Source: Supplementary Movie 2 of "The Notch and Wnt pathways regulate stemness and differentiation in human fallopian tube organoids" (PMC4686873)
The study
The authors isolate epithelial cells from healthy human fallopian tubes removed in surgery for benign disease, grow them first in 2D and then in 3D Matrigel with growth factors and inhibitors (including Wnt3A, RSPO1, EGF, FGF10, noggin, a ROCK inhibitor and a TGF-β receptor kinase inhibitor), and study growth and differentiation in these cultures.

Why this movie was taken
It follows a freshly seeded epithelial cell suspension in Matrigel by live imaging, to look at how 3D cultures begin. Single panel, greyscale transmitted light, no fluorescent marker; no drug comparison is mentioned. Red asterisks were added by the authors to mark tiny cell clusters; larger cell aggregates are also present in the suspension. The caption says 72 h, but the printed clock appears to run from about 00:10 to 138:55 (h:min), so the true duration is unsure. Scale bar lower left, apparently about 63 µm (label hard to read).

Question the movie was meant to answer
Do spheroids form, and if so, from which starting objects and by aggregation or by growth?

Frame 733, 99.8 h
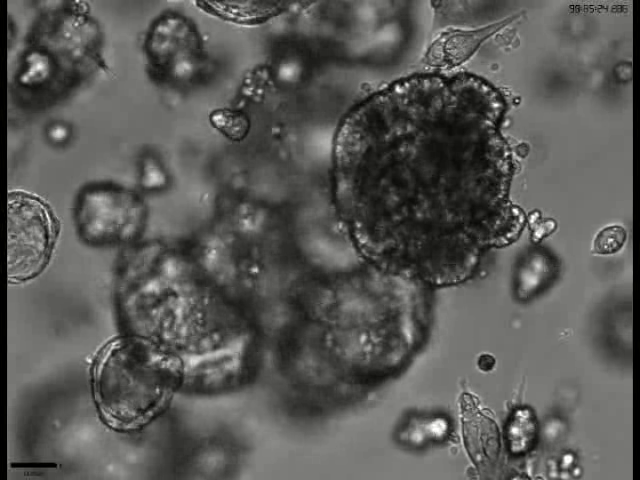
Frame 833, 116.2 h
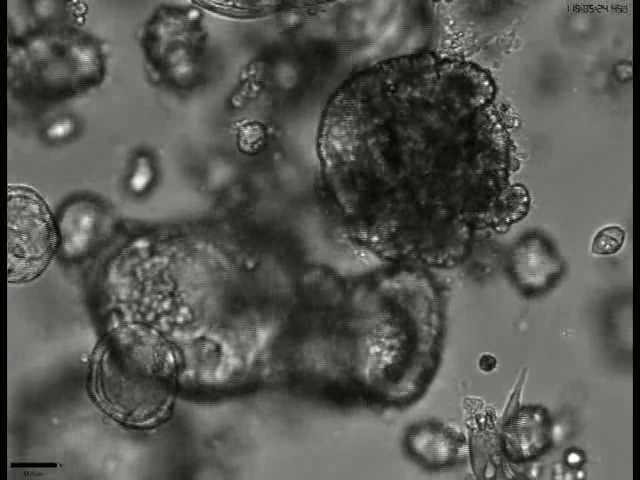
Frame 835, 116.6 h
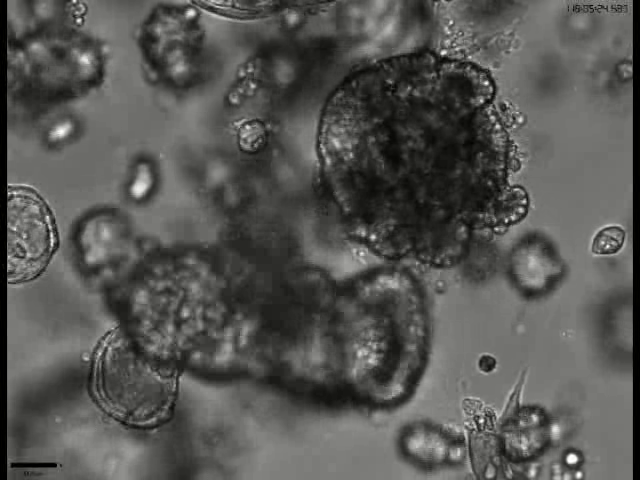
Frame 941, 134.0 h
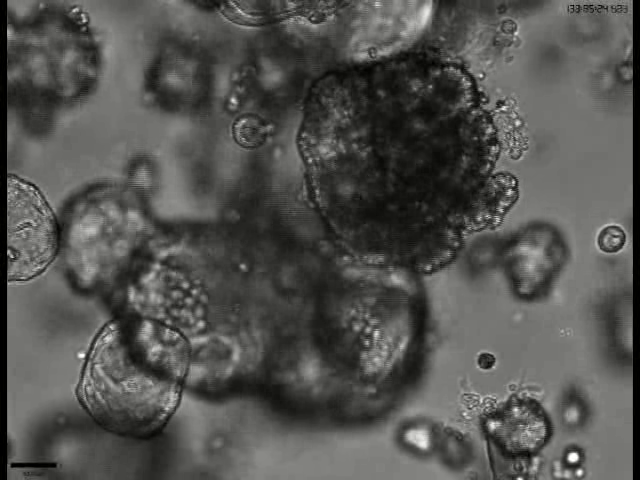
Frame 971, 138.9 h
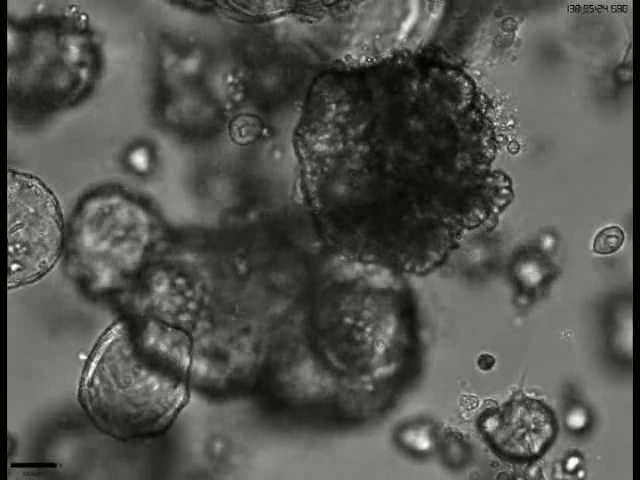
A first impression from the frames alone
A large spheroid collapses within about half an hour and refills over about 15 h, with both ends cycling together. The frames show the main lobe dropping from about 245 to 190 µm tall between 116.2 and 116.6 h. Its smooth interior turns into a dense mosaic, and the far end is drawn inward. Both ends are smallest at about 119–122 h and re-expand by 134 h. Fast deflation with slow refilling is known from other cystic epithelia, where rupture or leakage is followed by resealing and ion-driven fluid uptake. Here it implies (inference) that much of the apparent growth is pressurised fluid, so diameter is a poor readout of proliferation. The joint cycle hints at a shared lumen, but mechanical pulling alone would also explain it. No tear is resolved.

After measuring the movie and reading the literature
Fallopian tube organoids suddenly deflate, then refill
Some hollow balls of human fallopian tube cells growing in gel (3 of 6 followed) suddenly shrank within minutes to about an hour and then slowly swelled again, most likely because fluid inside leaked out and was replaced, although no leak was seen.

Not tested, because these movies cannot test it: whether fluid leaks, whether a wound reseals, what refills the lumen, and whether cells contract. There is no dye, z-stack or inhibitor, and no tear or outflow is visible. What follows is shape change, with a mechanism inferred.

Human fallopian tube organoids are hollow epithelial balls. Of six hollow bodies followed, three shrank suddenly and re-expanded, in six events. In this movie it was two of five bodies: the large fused body twice and the left-edge organoid once. In Movie 1 it was the one central organoid, three times.

The main event holds up. Length falls from 356 px at 116.2 h to 286 px two intervals later and 258 px by 119.5 h, then recovers to about 323 px by 134 h. Static objects stay put and sharp, and the neighbouring asterisk organoid keeps its edge within about 2 px. The first reader was right about the event, but most of the fall takes an hour or more, and only two thirds of the lost length returns. The left-edge organoid snaps inward about 2.3 h later in one interval. Movie 1 drops by 13%, 6% and 16% in area within 10-30 min. Movie 3 could not serve as a test.

The likeliest explanation is a pressurised lumen that leaks, recoils and refills (about 80%). A ROCK inhibitor in the medium makes active contraction less likely, and the three bodies that did not collapse argue against a culture-wide shock. Against a sudden burst are the hour-long course of the main event and the slow, small second dip (8%).

The shared-lumen idea rests on two events in one body. Both ends move within the same or the next interval, but the left leads each time, so mechanical pulling is equally possible. A bud on the main lobe does not visibly deflate.

For the source paper the consequence is modest. Size at a single time can mislead by about a quarter in this body, but cell expansion and mitoses in Supplementary Fig. 1a,b show real proliferation, so the finding does not show that most growth is fluid.

The paper partly reports the behaviour as a 'pulse-like growth pattern' in the Movie 1 caption, without numbers or cause. The nearest paper opened, PMC7903752, already describes sudden collapse and re-expansion over 30 min to 2 h with a rupture model. What remains is a measured example in fallopian tube organoids and one fused body whose ends collapse together: a new case of a known kind.

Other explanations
1. Focus change, drift or splice (under 3%). For: the body is out of focus; a real splice exists at 413-415. Against: static objects, sharpness and control region unchanged at 833-837.
2. Rotation or tilt at fixed volume (about 5%). For: single plane, no z-stack, so volume is never measured. Against: length and height fall together and the same two-ended view returns; the in-focus organoids in both movies do the same.
3. Active contraction expelling fluid (about 8%). For: ~1 h duration; slow second dip. Against: ROCK inhibitor in the medium, though its activity in these wells during imaging was not tested. May add to a leak.
4. External shock such as medium change (about 4%). For: medium is exchanged every 2-4 days; medium changes during imaging are not recorded. Against: asterisk organoid, bud and dark aggregate do not collapse; two bodies collapse ~2.3 h apart.
5. For the shared-lumen sub-claim only: mechanical pulling of the right end by the collapsing left lobe (about 50%). For: left leads in both events. Against: the right end moves out again during refilling.

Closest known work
Nearest paper opened: PMC7903752, pancreas and cholangiocarcinoma organoids by light sheet and bright field. Same: organoids inflate, suddenly collapse and expand again; events last 30 min to 2 h and are unsynchronised between organoids; fused organoids connect lumens; an osmotic influx, rupture and closure model. Differs: tissue, full 3D volumes, many organoids. What is left as new: timing and size of such events in fallopian tube organoids, and two ends of one fused body moving together (1 body).
Sebrell et al. 2018, human gastric spheroids, spontaneous rupture and fusion: not found in PMC, not opened; known from the citation in PMC7903752.
PMC12238380 (opened by keyword): lumen fusion under pressure; no spontaneous collapse in passages read.
PMC6423033 (opened by keyword): later fallopian organoid paper; no collapse in passages read.
PMC12807866, PMC8664257: abstracts only; lumen permeability in pancreatic organoids, inflation cycles in Hydra.

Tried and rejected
- Area of the main body: outline clipped by hand-set limits and halo; 69,089 > 55,428 px (-20%) is supporting only, and it returns to about the starting value where length does not.
- Edge tracking before frame 741: jumps of hundreds of px, so earlier events are untested.
- Automatic lower edge of the left organoid: failed twice; replaced by kymograph and row variance.
- Bottom edge of the asterisk organoid: noisy, unreliable; its left edge and kymograph used.
- Movie 3 area and edge: not usable as a collapse test.
- Movie 1 upward jumps at 253/254 and 359/360: clock gaps, rejected.
- Search for plume or tear at 833-845: none resolved.
- Printed clock minutes in the main movie partly unreadable; supplied frame-to-hour mapping used.

